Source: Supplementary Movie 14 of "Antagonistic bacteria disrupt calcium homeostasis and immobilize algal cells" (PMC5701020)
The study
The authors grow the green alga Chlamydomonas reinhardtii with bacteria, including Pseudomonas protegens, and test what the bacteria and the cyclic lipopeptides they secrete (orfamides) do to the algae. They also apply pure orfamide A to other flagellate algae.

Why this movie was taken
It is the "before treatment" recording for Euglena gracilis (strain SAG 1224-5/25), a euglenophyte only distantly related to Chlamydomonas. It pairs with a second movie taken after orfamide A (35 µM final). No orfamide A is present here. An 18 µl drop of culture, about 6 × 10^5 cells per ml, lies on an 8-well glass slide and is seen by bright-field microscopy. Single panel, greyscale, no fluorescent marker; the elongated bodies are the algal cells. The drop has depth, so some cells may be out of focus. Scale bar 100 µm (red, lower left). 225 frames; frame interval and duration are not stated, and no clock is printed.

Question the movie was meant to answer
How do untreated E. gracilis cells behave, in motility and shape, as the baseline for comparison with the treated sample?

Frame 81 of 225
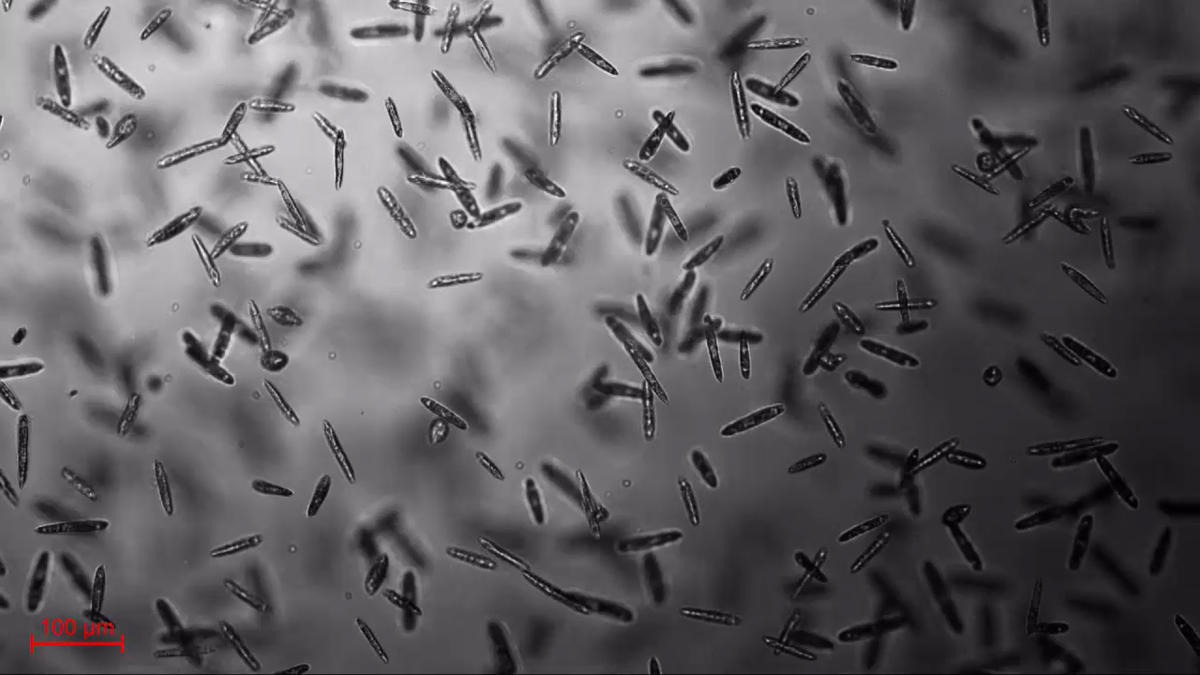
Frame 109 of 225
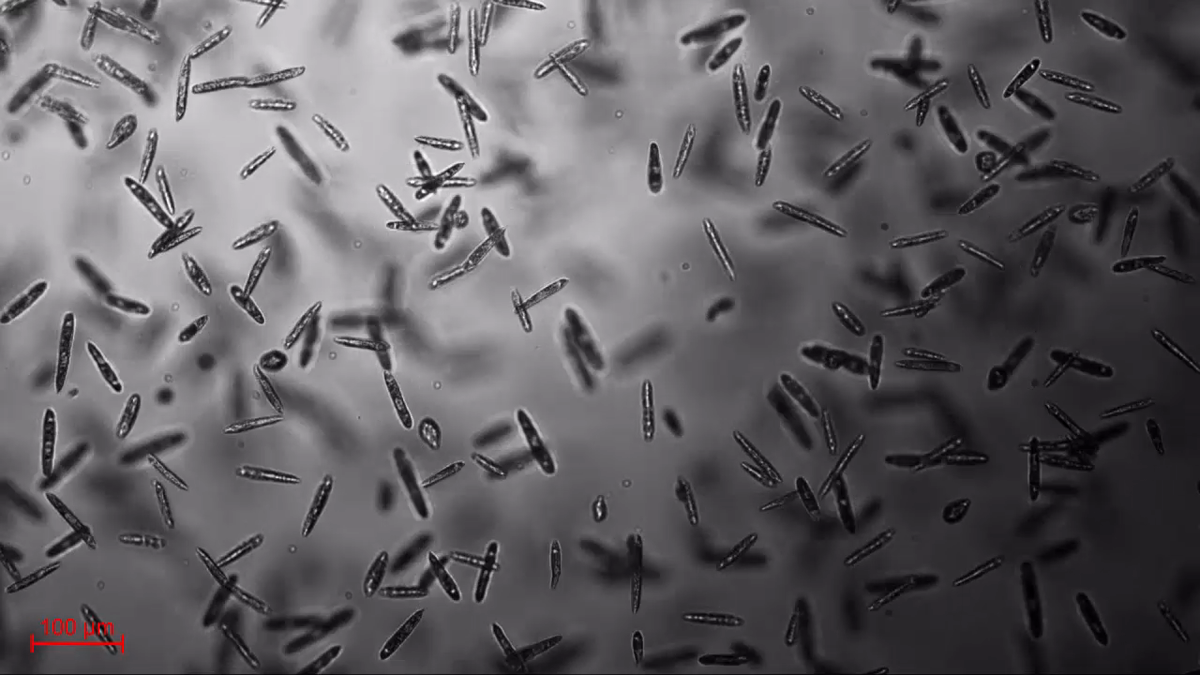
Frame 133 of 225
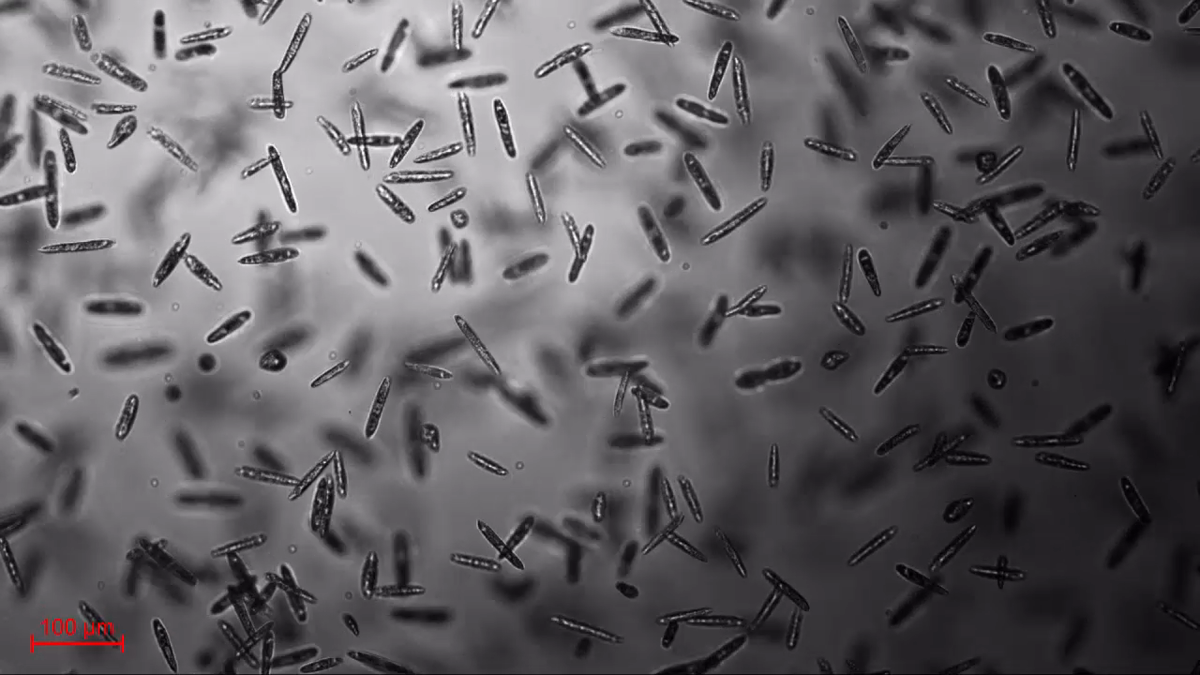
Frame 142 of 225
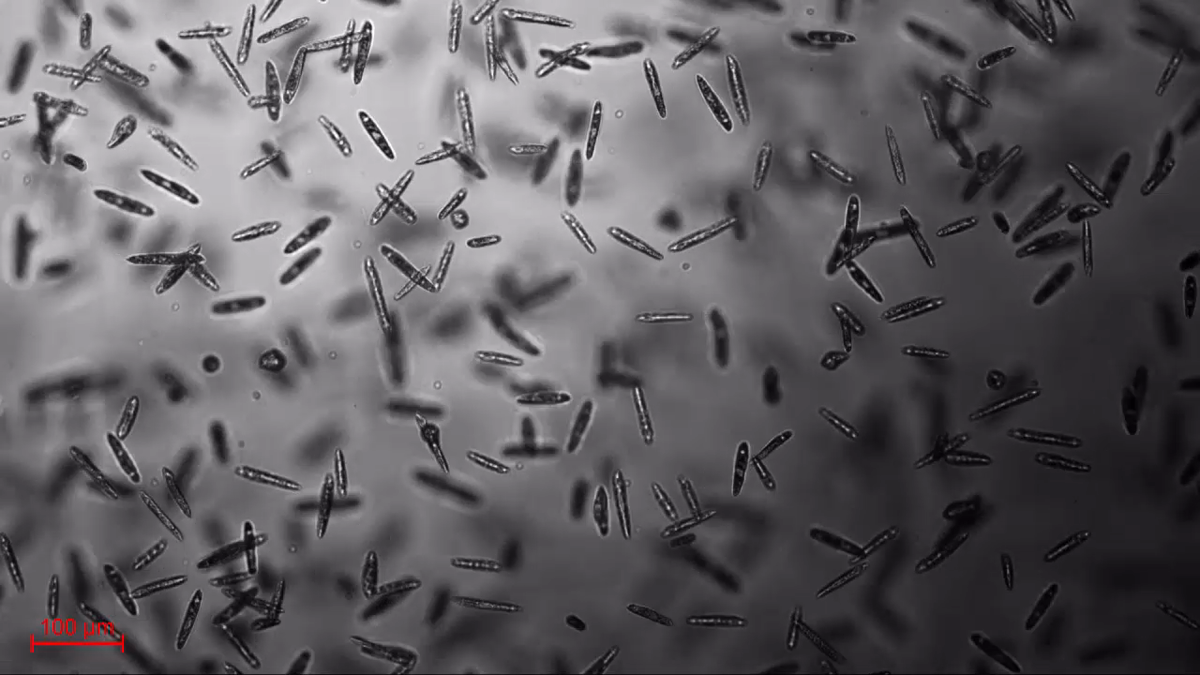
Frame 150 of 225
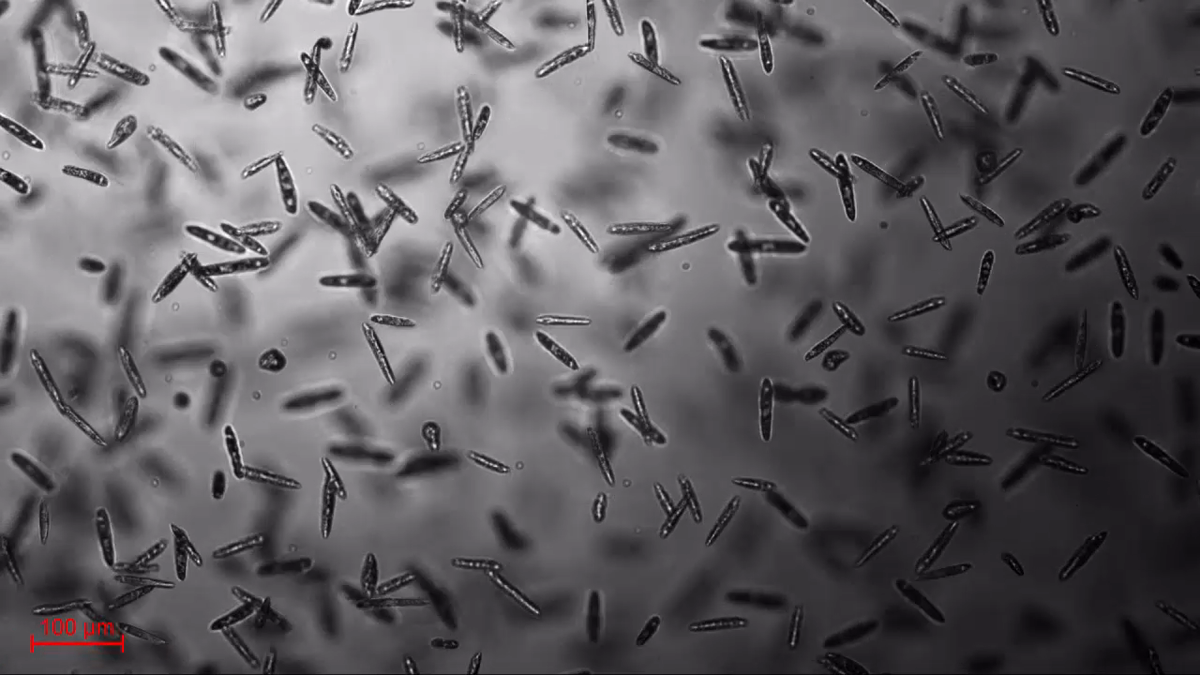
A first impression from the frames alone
Untreated swimmers progressively settle on the glass while staying fully extended. Seen: extended spindles that hold place and orientation become two to three times more numerous late in the recording than in the first 80 frames (approximate, from earlier notes). Glass specks stay sharp, so a focus shift does not explain it, and free swimmers continue to the end. Inference: loss of swimming is uncoupled from rounding, and the before-treatment baseline is not stationary in time. A treated movie taken later could therefore score more immobile cells without any orfamide effect. Possible causes are flagellar or pellicle adhesion, a response to the microscope light, or oxygen change in the drop.

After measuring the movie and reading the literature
Untreated Euglena swimmers progressively park on the glass
In this one untreated recording the number of Euglena cells lying nearly still and stretched out in the plane of the glass roughly doubles to triples while other cells keep swimming at the same speed, so the "before" sample is itself changing with time.

The tests that would name the cause (dim red light, coated glass, a focal stack, a time-matched solvent control) cannot be run on this material, and there is only one untreated Euglena recording. What follows is one field of one drop.

Euglena gracilis swims with one flagellum and can also round up. Here a further state builds up: mostly stretched cells lying nearly still in the plane of the glass. In short time-medians, where swimmers blur away, I count roughly 22 at the start and 78 at the end. Automated counts rise 1.7 to 2.9 fold at three thresholds, and rounded objects show no trend. The nearly motionless share of isolated sharp cells goes from 49 of 130 to 116 of 204 to 144 of 228 links, while swimmers keep about 12 px per frame. So parked cells are added; the population does not slow. The rise begins near frame 50. Two measures are less generous: long tracks level off after frame 150, and a coarse measure including blurred cells rises only 20-25%.

Focus is an unlikely cause: specks show no consistent change and the image does not drift. Following 46 late cells backward, about 13 show a moving cell entering an empty spot and staying, about 14 had only pivoted from beside the mark, and the rest are hidden by crowding; one may have come down from blur. At least four were short and dark at some point, so "fully extended" is a majority rule. Parked cells pivot and creep, and up to 5 of 18 early ones left.

The simplest reading is capture of swimmers at the surface with slow release. Adhesion by the flagellum is plausible but unseen. Light could contribute, though the published blue-light response is a rapid spin on the spot within two seconds. Sinking may supply some cells.

The treated companion movie has many parked cells from its first frames, no further rise and slightly increasing motion. That fits a surface already occupied, but focus and treatment differ. Other species' recordings give no convincing repeat, 0 of 5 opened.

The paper does not report the trend. It states, without numbers, that E. gracilis retained motility, and no figure or supplement I read shows the experiment. The first reader's caution is right in principle: a count of immobile cells would depend on when it was made. It does not undermine the paper's conclusion, which went the other way. Algal adhesion to glass is known in Chlamydomonas (abstracts); I found no printed time course for Euglena in a limited search. I rate this a real, ordinary-looking baseline effect.

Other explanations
1. Light-triggered stopping or light-increased stickiness from the lamp, about 14%. For: progressive under illumination; this species stops translating in strong blue light. Against: published onset is within about 2 s with spinning on the spot, whereas these cells lie nearly still and swimmers keep full speed. Light-increased stickiness is not excluded by any test here.
2. Passive sinking of cells that stopped higher up, about 9%. For: dark compact cells appear on the left late, #14 may have come from blur, and 19 of 46 arrivals are unreadable. Against: about 13 readable arrivals moved in.
3. Slow focus drift revealing cells already parked, about 4%. For: whole-image sharpness rises 22-28 to 32 and the coarse measure rises only 20-25%. Against: specks show no consistent trend and spots empty before are then entered.
4. General slowing (oxygen, toxicity, ageing), about 2%. Against: swimmer speed constant, no increase of rounded objects.
5. Reversed playback (release instead of capture), about 1%: untested.

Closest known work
Nearest opened: PMC5325543. E. gracilis under strong blue light switches from straight swimming to on-site rotation within 2 s; fewer than 10% of cells stopped or only rotated and were excluded. Same: this species ceases translating. Differs: synchronous, light-driven, spinning, recovers at light-off. What is left as new: a time course of quiet, near-motionless, mostly extended cells accumulating at the glass in an ordinary drop.
PMC9986316 (opened): 120 s tracking, slow direction changes; no settling in the passages read.
PMC7528813 (opened): non-motile mutant sediments faster; bears on passive sinking.
PMC7759384, PMC3679542 (abstracts only): Chlamydomonas flagella adhere to and glide on surfaces; same kind of event in another alga.
PMC11588070 (abstract only): light-dependent beat switching in E. gracilis.
Light-switched flagellar adhesion in Chlamydomonas is recalled from memory and was not found in my searches: a lead only.

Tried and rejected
Rigid templates and half-window correlation undercount because of passing cells and pivoting; used as lower bounds. Automatic onset frames were rejected: most were parked cells that had pivoted, and the same contaminates about 14 of 46 in a check. Automatic speck picking included cells, so its rising median was dropped for hand-picked specks. The coarse blob count weakens the size of the effect but mixes in blurred overlap. Gliding or common flow: creep along and across the axis is equal (0.044-0.048 vs 0.054-0.057 px/frame), mean drift about 0.03 px/frame; neither supported. Handed pivoting, 15 vs 7 and 10 vs 4 tracks, small and overlapping samples; not claimed. Fine-texture decline in Movie 15 not read as departures because its coarse count is flat and focus differs.

